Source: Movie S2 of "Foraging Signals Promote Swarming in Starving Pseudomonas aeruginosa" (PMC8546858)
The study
The authors grow P. aeruginosa strain PA14 on semisolid agar and test which environmental signals affect swarming, the collective movement of a bacterial population over a surface. One signal tested is a low concentration of ethanol.

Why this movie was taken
It tests populations that have first sat on the agar without ethanol for different times. Three plates of PA14 on mPGM swarm agar (a low-nutrient peptone medium with no ethanol) are filmed side by side. A (left): no ethanol added. B (middle): ethanol added at 11:45 h. C (right): ethanol added at 23:45 h. For the related figure the text says 0.1% ethanol was added at the periphery of the plate; the movie is probably the same. The usual swarming assay is a 2 µl spot at the plate centre, 0.6% agar, 37°C. Images are greyscale views of whole plates. The related figure used a GFP reporter for the rhlA promoter (rhamnolipid surfactant), but it is unsure whether the movie shows any fluorescence. The clock, in hours:minutes, runs from 00:00 to 49:20. No scale bar.

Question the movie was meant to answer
Does adding ethanol after different waiting times change how the colony grows or spreads, compared with no ethanol, and if so when and how?

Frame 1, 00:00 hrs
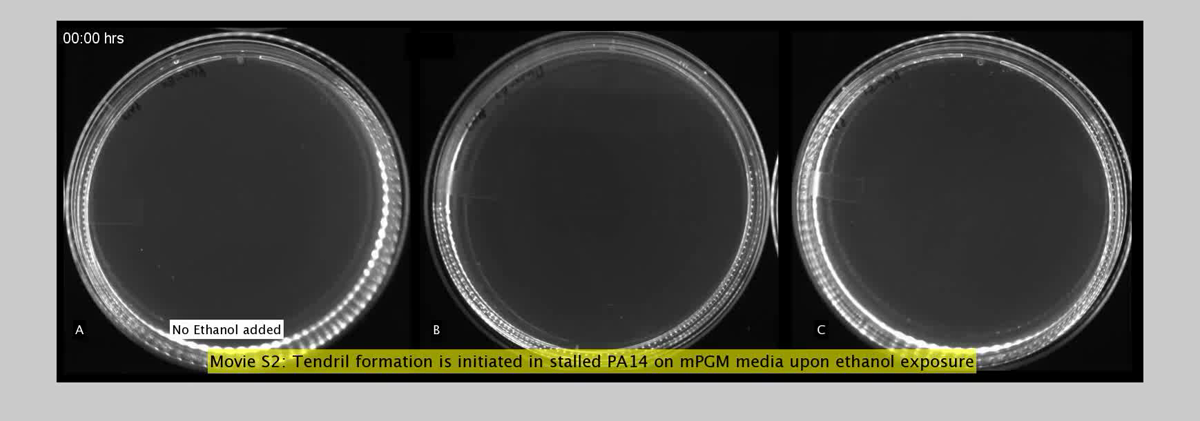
Each plate should carry a small founding population of P. aeruginosa PA14, probably a 2 µl spot at the centre, sitting on soft, nutrient-poor agar. From other work, swarming in this species needs enough cells, working flagella, and rhamnolipids. These surfactants are made by RhlA and RhlB, largely under quorum-sensing control, and lower surface tension so that a thin fluid film can carry cells outward, in PA14 typically as branching tendrils. Growth alone, without that shared surfactant and motility, leaves a compact colony that widens slowly.

The experiment asks whether a population that has settled without ethanol can still switch to swarming when ethanol arrives, and whether a longer wait changes the response. Ethanol at about 0.1% could act as a signal, as a carbon source (PA14 can oxidise it), or by altering surface wetting; plate images alone cannot separate these.

At time zero, all three populations are in the same ethanol-free condition and too sparse to see: the agar is uniformly dark, with no colony or tendril at any centre. Faint straight-edged outlines at the agar margin, clearest in C, are not bacterial growth and may mark the site for adding ethanol. Nothing yet shows rhlA reporter activity, so this frame serves as the shared baseline.

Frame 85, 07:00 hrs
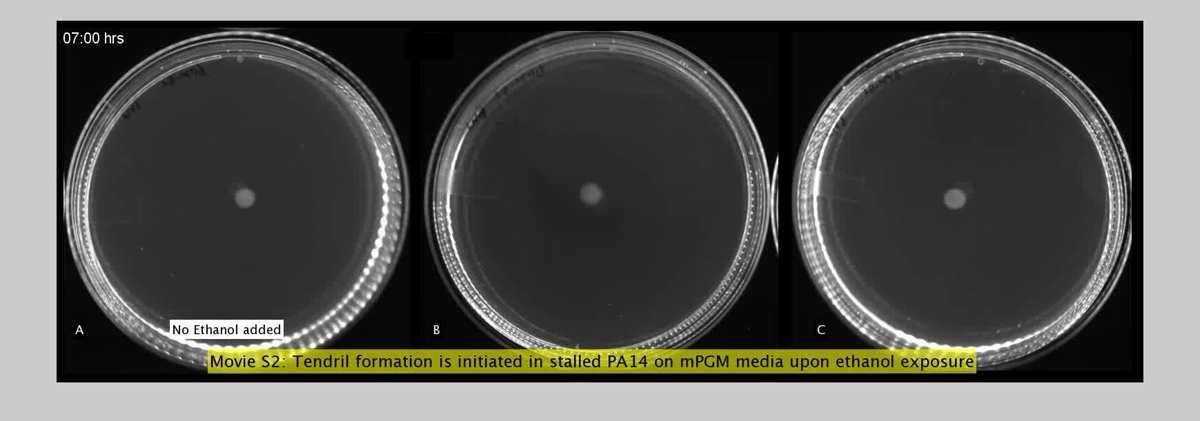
Each founding population is multiplying where it was spotted, building a dense colony without yet swarming. The bacteria first become detectable as a very faint ring at about 01:10, clear by 02:20; the interior then fills in, and by 07:00 each plate carries a compact, nearly uniform disc. The early ring probably reflects cells left at the rim as the inoculum drop dried or soaked in, though faster growth at the edge, where fresh nutrients diffuse in, could add to it.

Most of the change is thickening: the disc brightens steadily while its diameter grows by only about a third, and its margin stays smooth, with no tendrils. This fits division plus slow edge expansion. Rising density should let quorum-sensing signals accumulate, but whether rhamnolipid production has begun cannot be seen, because brighter colonies are explained by more cells scattering light.

A, B and C behave alike, as expected before any ethanol, so later differences will start from closely matched colonies.

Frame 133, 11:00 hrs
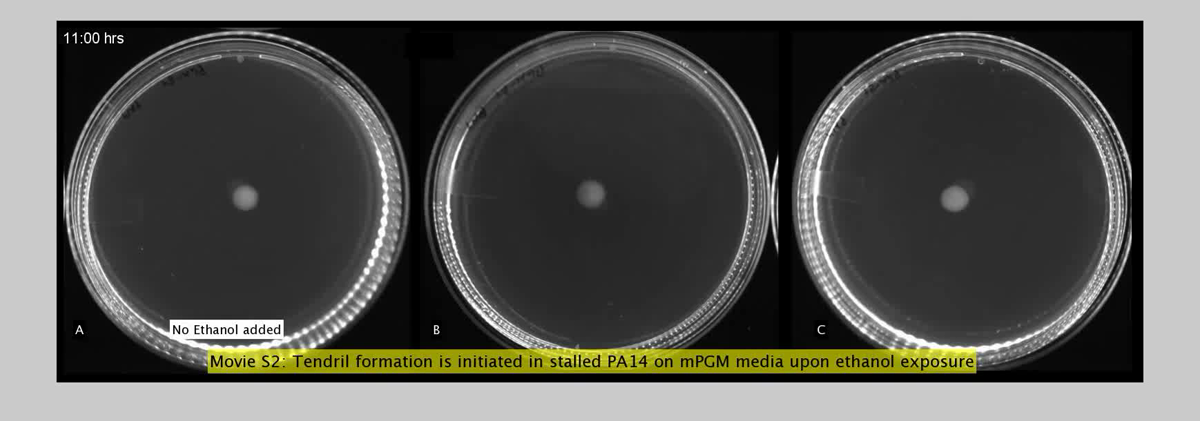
All three populations are still expanding as compact colonies without breaking into a swarm. Over these four hours each disc widens gradually by roughly a quarter, with no jump, and its margin stays essentially smooth, with no tendrils. The centres brighten by a further 20–30%, but the gain fades and they are close to a plateau by 11:00, while the rim keeps moving at about the same pace as before. Thickening is therefore ending while outward spread continues. Cells in the interior are probably slowing as they deplete the peptone beneath them, while those at the rim still reach fresh nutrients.

On a 90-mm dish the edge advances about 0.15–0.2 mm per hour, whereas PA14 swarm tendrils typically move at millimetres per hour. That suits growth with limited local spreading. The "stalled" state named in the title therefore means a failure to launch tendrils, not arrested growth. Cell number alone may no longer be limiting; insufficient rhamnolipid or surface fluid is a plausible block, but neither can be seen.

B still matches A and C shortly before its ethanol at 11:45.

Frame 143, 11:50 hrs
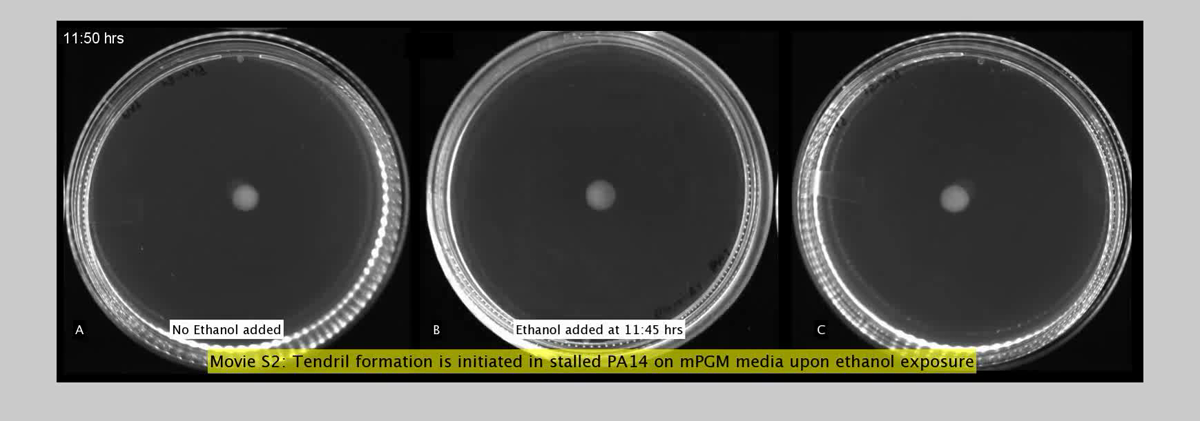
The populations did not visibly respond over this interval. Each remains a compact, tendril-free colony creeping outward at most slightly, and the one in B looks the same on either side of its ethanol addition at 11:45. B's plate was lifted and put back turned by roughly half a circle, as its handwriting shows, so its small shift and altered lighting are not growth or spreading, and directions in B cannot be compared across this point.

Five minutes is too short to expect a swarm. If ethanol went on at the plate edge, it must first reach cells several centimetres away. Diffusion through agar alone would take days over that distance, but vapour crossing the headspace could probably deliver some within minutes to hours. The cells would then have to sense or oxidise it and, if surfactant is what they lack, make enough rhamnolipid to wet the surface. A and C, still without ethanol, serve as controls for any later change in B.

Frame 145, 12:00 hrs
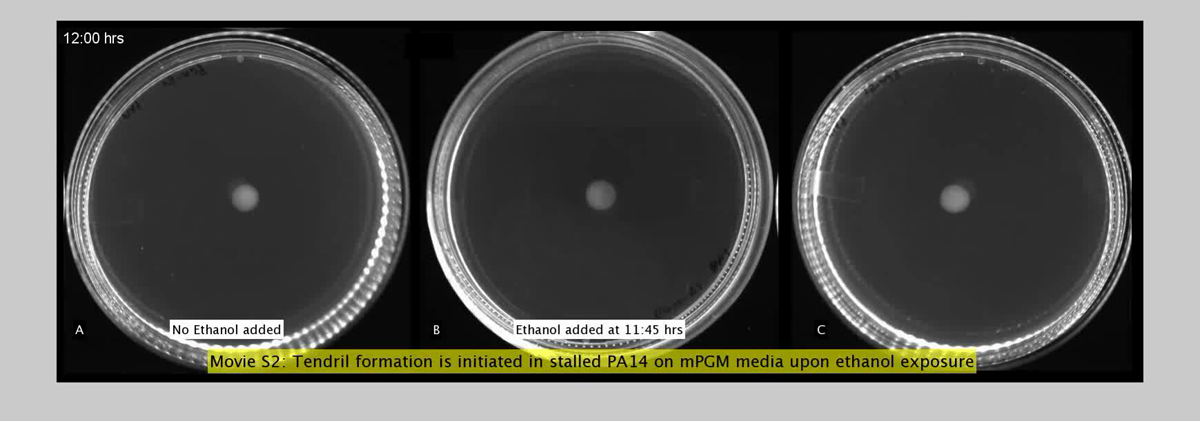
The populations still show no visible response. Fifteen minutes after ethanol was added to B, its cells remain packed in a smooth-edged disc of unchanged width, without tendrils or a spreading film, and the colonies in A and C hold the same compact form.

B's colony has become dimmer over these ten minutes, but the bare agar around it dims too while A and C stay steady. This is therefore more likely a change in lighting or in lid moisture after handling than cells dying, dispersing or thinning out.

The lack of movement argues against ethanol causing an immediate wetting-driven spread, although how much has reached the colony is unknown. It does not rule out a slower response: cells that must sense or metabolise ethanol, change gene expression and accumulate surfactant would probably need longer, and those steps would be invisible here.

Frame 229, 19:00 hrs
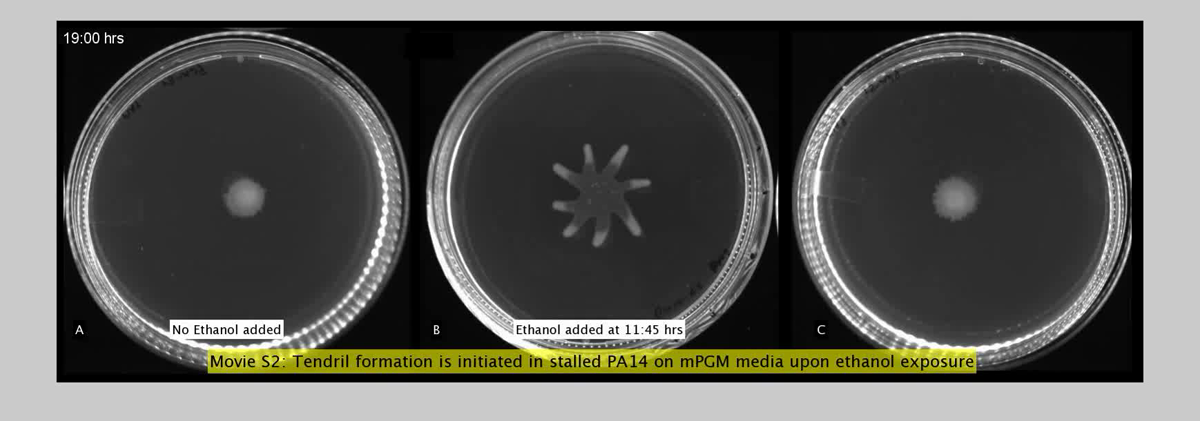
The population in B has switched from compact growth to swarming, first reorganising within an hour of ethanol and budding after about three. Its centre begins to dim from about 12:05 and is darker than its rim by 12:25, while the edge speeds up to about 0.5 mm per hour, more than twice A's. The rim becomes angular by 14:20, buds by about 14:55, and by 19:00 eight tendrils radiate outward. On a 90-mm dish the tips advance roughly 2–2.5 mm per hour, too fast for growth alone at the colony's earlier pace.

Cells appear concentrated at the tendril tips, while the centre and tendril bases dim, so the swarm is probably drawing out existing cells in a thin fluid film. Reporter expression could also contribute if fluorescence was recorded. Ethanol seems to act through the cells rather than by wetting the agar directly: in the paper's companion movie, PA14 swarms on agar containing ethanol, but neighbouring mutants lacking ErdR, a regulator linked to ethanol use (PMC8402216), or RhlR stay compact for a day, although the erdR mutant swarms on richer agar without ethanol. Tendrils leave on all sides, suggesting a colony-wide trigger.

A and C, still without ethanol, widen by nearly half at about 0.2 mm per hour and develop slightly scalloped edges, C more than A, but make no tendrils. Ethanol is thus the likely trigger, although B's plate was also handled.

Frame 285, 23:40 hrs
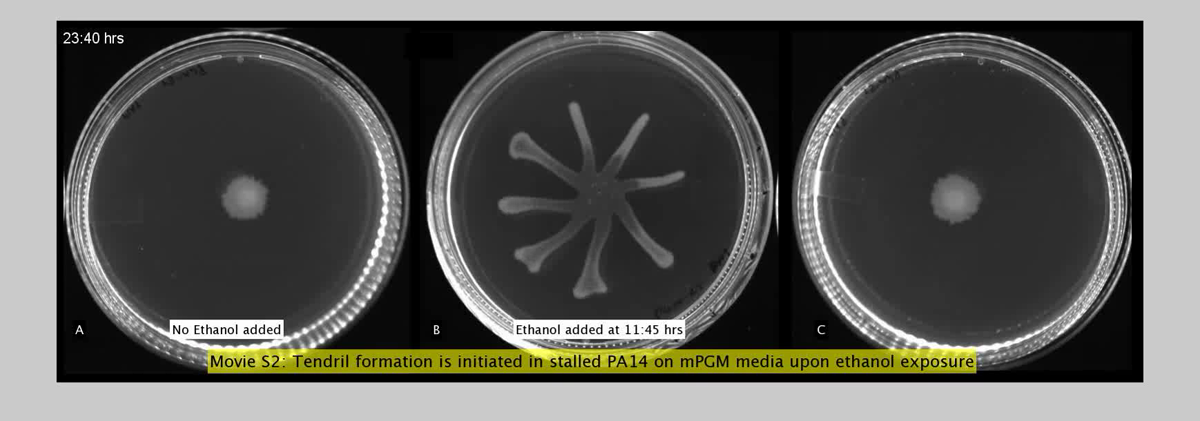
The swarm in B is still being driven outward, mainly by extending the eight existing tendrils, with no new ones emerging from the centre. If the dishes are standard, the tips advance at about 2–3 mm per hour without slowing, so surfactant-supported motility seems to be sustained. The tendrils stay separate; in other work, PA14 tendrils avoid one another, probably through surfactant or fluid gradients.

From about 22:05, tips on one side of the colony flare, and by 23:40 the two broadest begin to fork, while opposite tips stay narrow. Local differences in wetting, cell supply or ethanol could cause this.

The bright segments lengthen because the tips outrun their inner boundaries, so I would revise my earlier picture: cells are not simply packed at the tips, but also left behind along the track, where they probably divide on fresh peptone.

A and C widen slightly and keep scalloped edges without tendrils. Waiting alone has therefore not triggered swarming by 23:40, five minutes before C receives ethanol.

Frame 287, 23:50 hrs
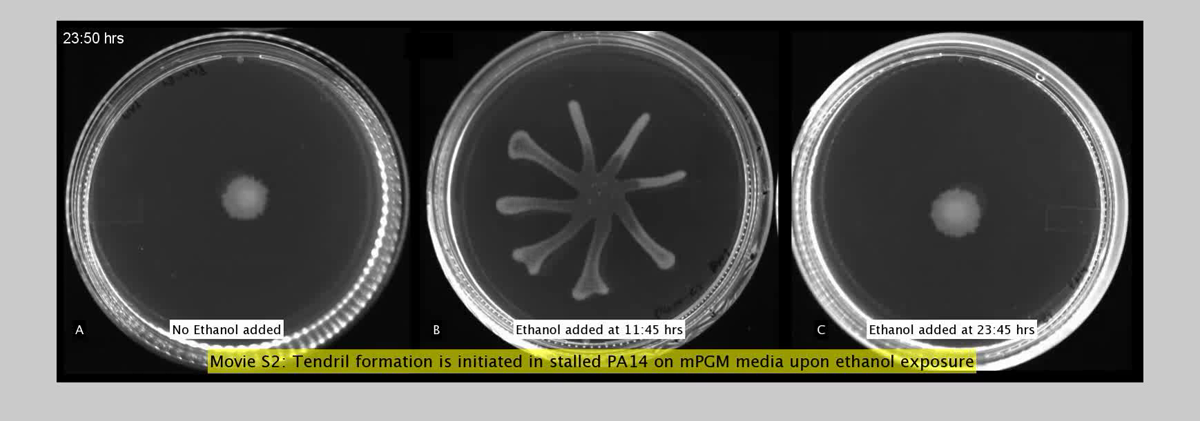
The population in C has not visibly responded in the five minutes since ethanol was added. Its cells still form a compact, scalloped colony of essentially unchanged width, without tendrils. C's plate was out of view at 23:45 and came back turned by roughly half a circle, as its marginal outline and handwriting show, so the colony's shift is not movement and directions there cannot be compared across this point.

The test now concerns an older colony, not far short of twice as wide as B's was at 11:45. Its centre has hardly brightened since about 11:00 and its outer zone is thinner, so it has spread rather than thickened, and its interior is probably more starved. If cell number or quorum-sensing signal limited B's response, C might respond faster; if ethanol delivery or the making of surfactant sets the pace, a similar lag is likelier; if ageing impairs the cells, the response could be slower or absent. Because both treated plates were handled, A does not control for disturbance.

B's tendrils advance barely perceptibly, as expected over ten minutes at their earlier speed, and A is unchanged.

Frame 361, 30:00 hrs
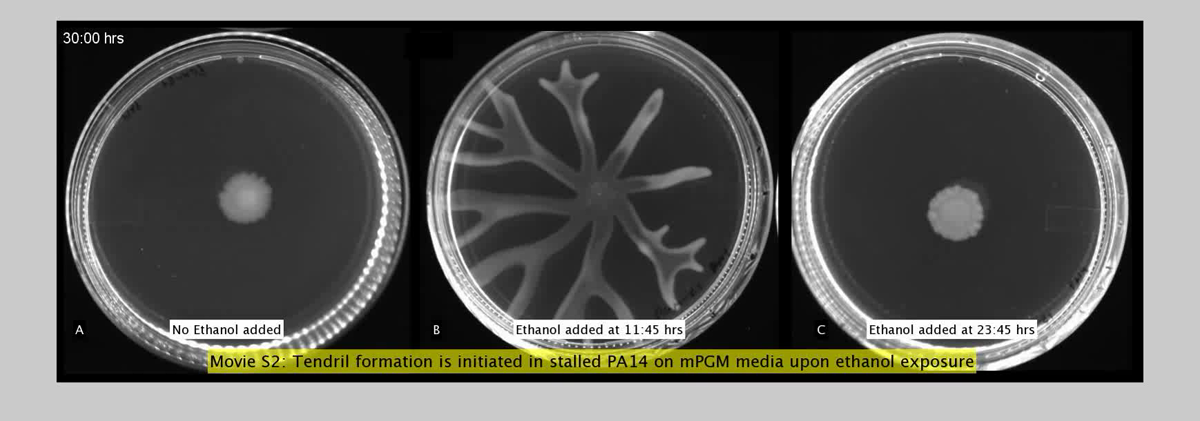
The established swarm in B is now filling the plate by splitting its tips, while C has begun to respond without yet swarming. In B, flared tips fork into diverging branches that stay apart. The forking starts on the faster side, whose first branches reach the plate margin by about 27:00, with others following to 29:00, then extends to neighbouring tendrils, one of which also buds sideways. Splitting as the gaps widen probably lets cells reach unused agar while avoiding one another's surfactant or fluid gradients.

Two tendrils remain unbranched and have slowed from about 2 mm per hour to an average near 1, and well below that by 30:00. They widen and brighten, consistent with cells accumulating behind slow tips, perhaps where the surface is drier.

C's outer zone starts to brighten 40–70 minutes after ethanol and has gained about half by 30:00, until it nearly matches the centre; A's outer zone does not. Some ethanol has therefore probably reached C's cells about as fast as it reached B's, and renewed growth is a plausible result. In other work, rhamnolipid gene expression in colonies follows growth rate (PMC8821651). Yet at 6¼ h C has no dim core and no tendrils, whereas B's core dimmed within an hour and it budded by about 3 h. Starting to respond is not what delays the older population; a later step towards swarming is. C and A widen alike, by about 15%.

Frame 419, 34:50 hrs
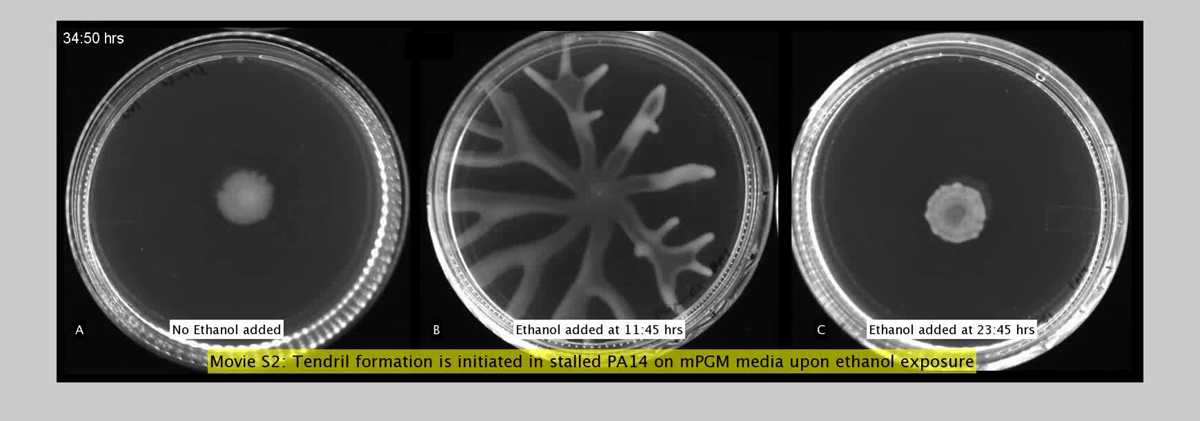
The population in C is reorganising, still without swarming. Its centre begins to dim shortly before 32:25, and by 34:50 a broad dim core sits inside a bright, angular rim, while the colony widens only slightly. B's core became darker than its rim about 40 minutes after ethanol and reached the contrast now seen in C by 1¼ h; C passes those stages at roughly 8¾ and 11 h. Cells may be moving outward, but lysis or thinning in a starved centre would look similar, so this is not yet proof of a swarm starting. Because C's outer zone responded to ethanol within about an hour, the delay probably lies in a later step: age could slow surfactant production or motility, and drier agar could resist wetting.

B's swarm is losing speed. Its two mostly unbranched tendrils now advance well under 1 mm per hour on a 90-mm dish, though one grows a small side bud and dims in a narrow strip behind its tip. Neighbouring forked branches still lengthen slowly. Drying, peptone depletion, ethanol loss or inhibition by neighbouring branches could limit them.

A widens only slightly and stays brightest at its centre, which suggests C's remodelling is not simply ageing.

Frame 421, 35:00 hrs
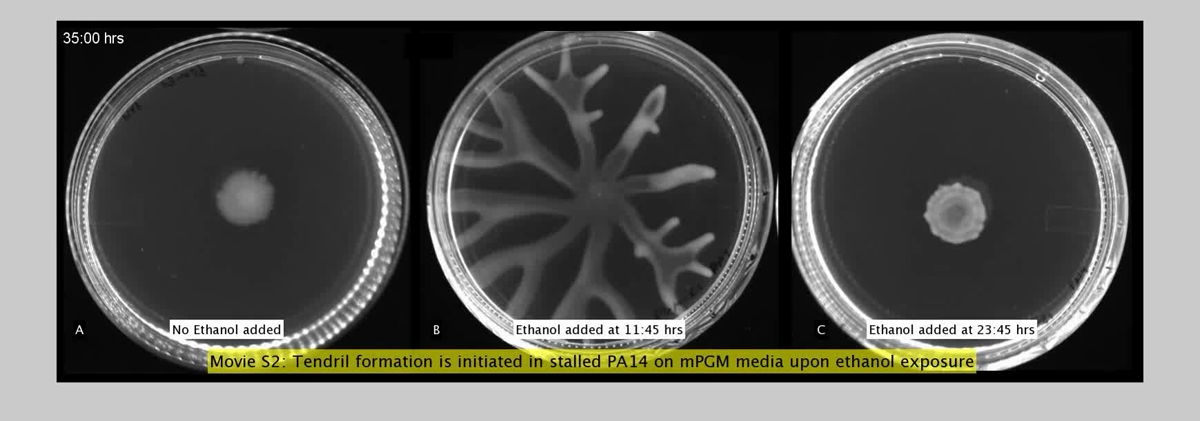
The populations barely change over these ten minutes. In C, 11¼ h after ethanol, the cells still form a compact colony, and its dim core is slightly darker. A few small points on its margin stay in the same places, and the sharpest moves out by about 0.2 mm on a 90-mm dish, a pace several times the colony's earlier creep but near the limit of what can be resolved. These points could be places where surfactant or cell pressure is starting to push the edge outward, or uneven edge growth; none has lengthened into a tendril. There is no sudden release of fluid or cells at this stage.

B's slow tendrils show no measurable advance. At well under 1 mm per hour, they would move only a fraction of a millimetre in this time, so this does not show that the swarm has stopped. A remains a compact, tendril-free colony.

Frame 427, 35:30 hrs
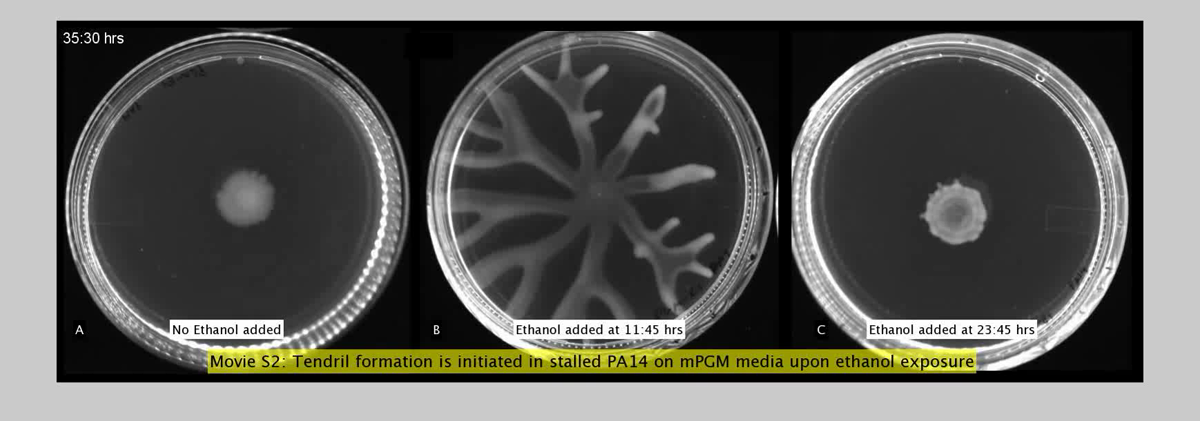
The population in C has begun to bud, about 11½ h after ethanol. Small points on one side of its margin sharpen progressively, and by 35:30 they project as short, narrow buds, while the rest of the edge keeps its lobes and the colony body hardly widens. On a 90-mm dish the longest has gained about 0.8 mm in half an hour, much faster than the colony's earlier creep and nearer the pace of B's early tendrils. This makes uneven edge growth less likely and suggests that cells are now breaking out locally, probably where surfactant and fluid first suffice to wet the agar. The buds face away from the marginal outline, so if ethanol was added there, nearness to it does not set where they start.

The older population can therefore still respond, but buds after a far longer lag than B's, 11½ h against about 3 h. Age or drier agar could explain it; slow ethanol delivery is less likely, because C's outer zone had begun to brighten within about an hour. A stays compact, and B's slow tendrils show no measurable advance.

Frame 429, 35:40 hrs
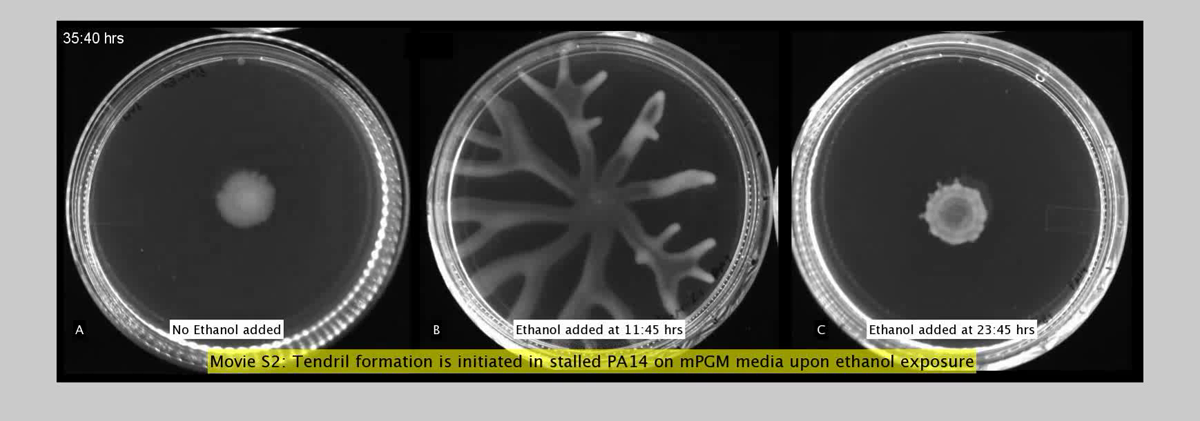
C's first buds are still lengthening, without a sudden acceleration into a full swarm. The two clearest ones each gain about 0.3 mm in ten minutes on a 90-mm dish, close to 1.7 mm per hour, as fast as or slightly faster than over the previous half hour and close to B's early tendrils. Their steady advance from the same points supports local breakout sites over flicker, and the rest of the margin has barely joined in. The condition that lets cells leave, probably enough surfactant and fluid to wet the agar, therefore still seems to be met only locally.

B's branches keep their positions relative to one another, with no measurable advance at the slow tips; the whole plate is nudged by about 1.4 mm at 35:35, which is not spreading. A remains compact and tendril-free.

